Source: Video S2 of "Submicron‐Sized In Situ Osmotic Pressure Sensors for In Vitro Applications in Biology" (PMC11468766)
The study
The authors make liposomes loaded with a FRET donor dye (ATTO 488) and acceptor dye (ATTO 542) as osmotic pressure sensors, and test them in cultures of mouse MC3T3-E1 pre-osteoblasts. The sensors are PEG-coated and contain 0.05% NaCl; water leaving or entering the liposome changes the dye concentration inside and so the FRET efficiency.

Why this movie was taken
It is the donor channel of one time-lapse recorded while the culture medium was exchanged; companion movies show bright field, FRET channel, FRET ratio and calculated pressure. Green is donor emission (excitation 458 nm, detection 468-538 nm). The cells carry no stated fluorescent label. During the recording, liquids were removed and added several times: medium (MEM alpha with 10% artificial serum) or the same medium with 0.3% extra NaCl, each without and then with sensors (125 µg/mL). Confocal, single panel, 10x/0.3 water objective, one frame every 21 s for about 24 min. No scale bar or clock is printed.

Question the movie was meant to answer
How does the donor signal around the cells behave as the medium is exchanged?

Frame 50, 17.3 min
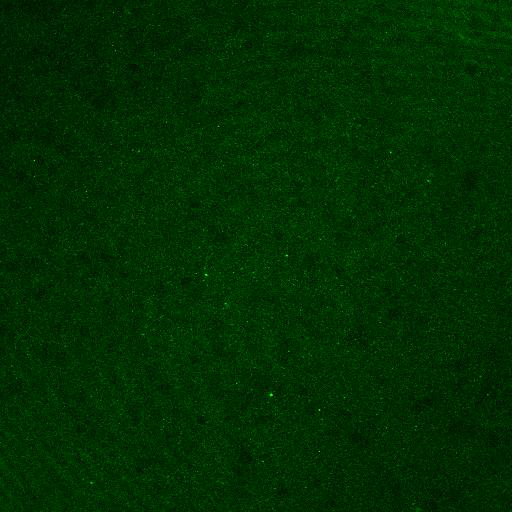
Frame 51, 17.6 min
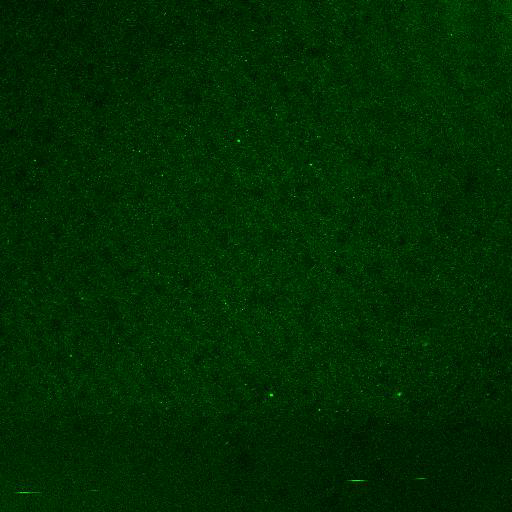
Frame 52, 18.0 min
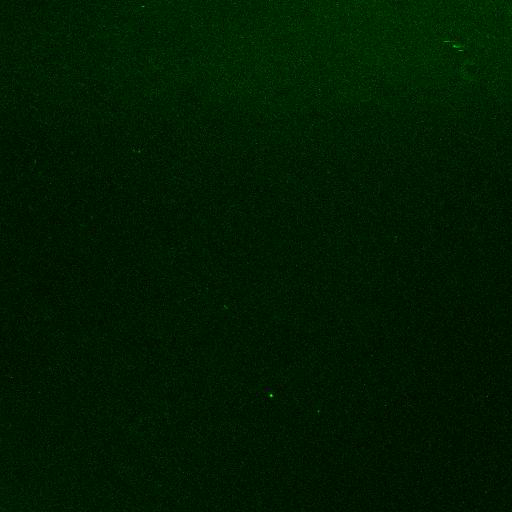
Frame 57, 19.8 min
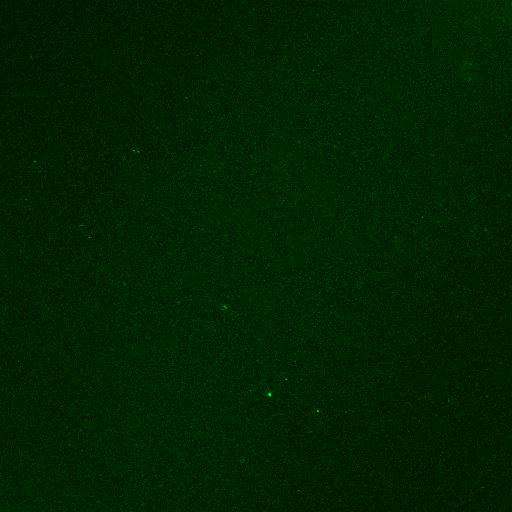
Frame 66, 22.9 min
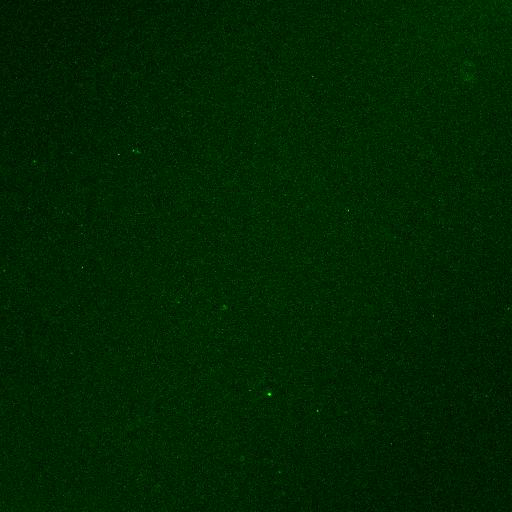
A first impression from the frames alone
Cell shadows disappear within about 20 s of the salt step and do not return for six minutes. Seen: before the salt step many adherent cells stand out as dark patches that exclude the liposomes. By 18.0 min they are gone, and they stay gone while donor emission recovers by about a third. After the first, normal-medium sensor addition they emerged within about a minute of a similar recovery. Focus loss is a weaker explanation, because the anchored speck and fainter attached specks stay sharp and are easier to see afterwards. Inference: the cells lose height and recover little, or their membranes begin to admit sensors. The second would be a toxic effect and would spoil the idea that the sensors report only extracellular pressure. The unlabelled cells thus become a negative-contrast volume readout that the donor channel was not designed to give.

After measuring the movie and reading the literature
Cell shadows fade when salty medium arrives
Unlabelled bone-forming cells show up as dark gaps in a glowing sensor liquid, and in 144 of 146 measured gaps in one dish the darkness fell by more than half after saltier liquid was added, most of it within two frames (about 40 seconds), probably because the cells shrank, although a change of focus cannot be ruled out.

What cannot be tested comes first: there is no z-stack, no dead-cell stain, no normal-to-normal sensor exchange and only one dish. The cause is therefore inferred.

Unlabelled cells appear as dark gaps where sensors are excluded. After the salt step 144 of 146 gaps lost more than half their depth; 16 of 146 still exceed 0.10 in the autofluorescence-corrected FRET channel, so they fade by about 80% (0.21 to 0.04) without all vanishing. In the donor channel they seem to vanish completely because faint cell autofluorescence fills the remainder.

Two frames in which liquid arrived mid-scan help. In frame 51 salty medium covers the lower rows at its final brightness, yet 14 of 15 shadows there are still at least 0.10 deep; 14 of 15 fell by frame 53. In frame 28 normal sensor medium reaches cells coming from salt; shadow depth is only 0.04 and rises to 0.20 in four frames, with 64 of 64 later deeper, though these were selected for having shadows later. Shadow depth lags the medium in both directions, so medium brightness is not the cause.

In simultaneous bright field, texture rose at 144 of 146 positions, and the cells inspected look smaller, dark-edged and crenated. I favour osmotic shrinkage, about 55%.

Several results weaken this. Across cells, shadow loss does not follow bright-field change (r = -0.05). A round-looking cell lost its shadow. The loss is larger than I would expect from 0.3% NaCl. Focus is not identical: brightness falls within frame 52, and specks on the dish end at 1.17 of their frame 39-43 value, 8 of 13 within 30%; the debris control rests on two objects. Against focus, the specks did not fade, contrast reversed at only 1 of 146 positions, and a similar speck dip after the first sensor addition was followed by shadow growth. Focus stays at about 30%.

Membrane failure is unlikely, about 7%: the fill-in appears in the FRET channel, where leaked dye would not show, and cells are nearly shadowless at first contact with sensors. It was not tested with a stain.

The paper prints the shadows in Figure S17 but its text on this experiment reports only the rise in pressure. Rapid height loss after hypertonic exchange (PMC8649806) and cell volume from dye exclusion (PMC10850064) are known. What remains is an uncalibrated example of both in a sensor movie.

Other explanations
(1) Focal shift on liquid exchange, about 30% as main or large cause; not excluded. FOR: brightness in both channels falls within frame 52 and recovers slowly; attached specks dip to 0.72 (frames 52-54); specks at 61-69 are a median 1.17 of frames 39-43 and 1.61 of frames 46-50, with only 8 of 13 within 30%, so the plane or optics are not identical. A wider automatic search for dark bright-field objects was inconclusive: many of 27 changed, some of them cells or removed debris, so the inert-debris control rests on just two objects (0.80 and 0.92). The round cell that lost its shadow also fits. AGAINST: specks on the dish are, if anything, brighter afterwards, so the slice did not clearly leave the dish surface; the first sensor addition caused a similar speck dip (0.68) but shadows then grew; bright-field contrast did not reverse at shadow centres (1 of 146). (2) Membrane failure and sensor entry, about 7%. FOR: granular look, fill-in. AGAINST: fill-in is seen in the FRET channel, which leaked free dye would not give, so liposomes of submicron to micron size would have to enter almost at once; and shadows are also weak at first contact with sensors in frame 28. No dead-cell stain exists. (3) Contrast dilution or display, under 3%: frame 51 has strong shadows at the final brightness. (4) Film evaporation, mixing or sensor toxicity adding to shrinkage, about 5%: untested.

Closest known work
Nearest opened: PMC8649806 (opened at matching passages): HeLa cells after hyperosmotic medium exchange lose height and volume, mostly within the first minute. Same event and time scale; differs by labelled cells, z-stacks and beads. PMC10850064 (opened at matching passages): N2FXm builds on fluorescence exclusion with dextran at low magnification and shows hyperosmotic shrinkage at 2-min resolution. Same negative-contrast principle; differs by a chamber of known height. What is left as new: only that a liposome osmotic sensor gives a similar, uncalibrated negative contrast of MC3T3-E1 cells in one dish. Not opened, abstracts only: PMC5989133 (fluorescence exclusion of red cells), PMC10579240 (osmotic shock and traction force), both; PMC11581439 (hypertonic shrinkage), a check. Source: PMC11468766.

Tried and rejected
Contrast dilution: rejected by frame 51. Misregistration: a shift search did not recover shadows (frame 69 best 0.052). Autofluorescence masking: real in donor, corrected, loss persists. Mask tied to old cell outlines: with post-salt dark cell bodies FRET exclusion still falls from 0.168 to 0.066. Bright-field contrast reversal as a sign of defocus: 1 of 146. Tests that came out against or did not help: per-cell shadow loss against bright-field change (r = -0.05), speck constancy (8 of 13 within 30%), wider debris control (inconclusive), all a check. Shadows at the first salt step: not measurable, no sensors.

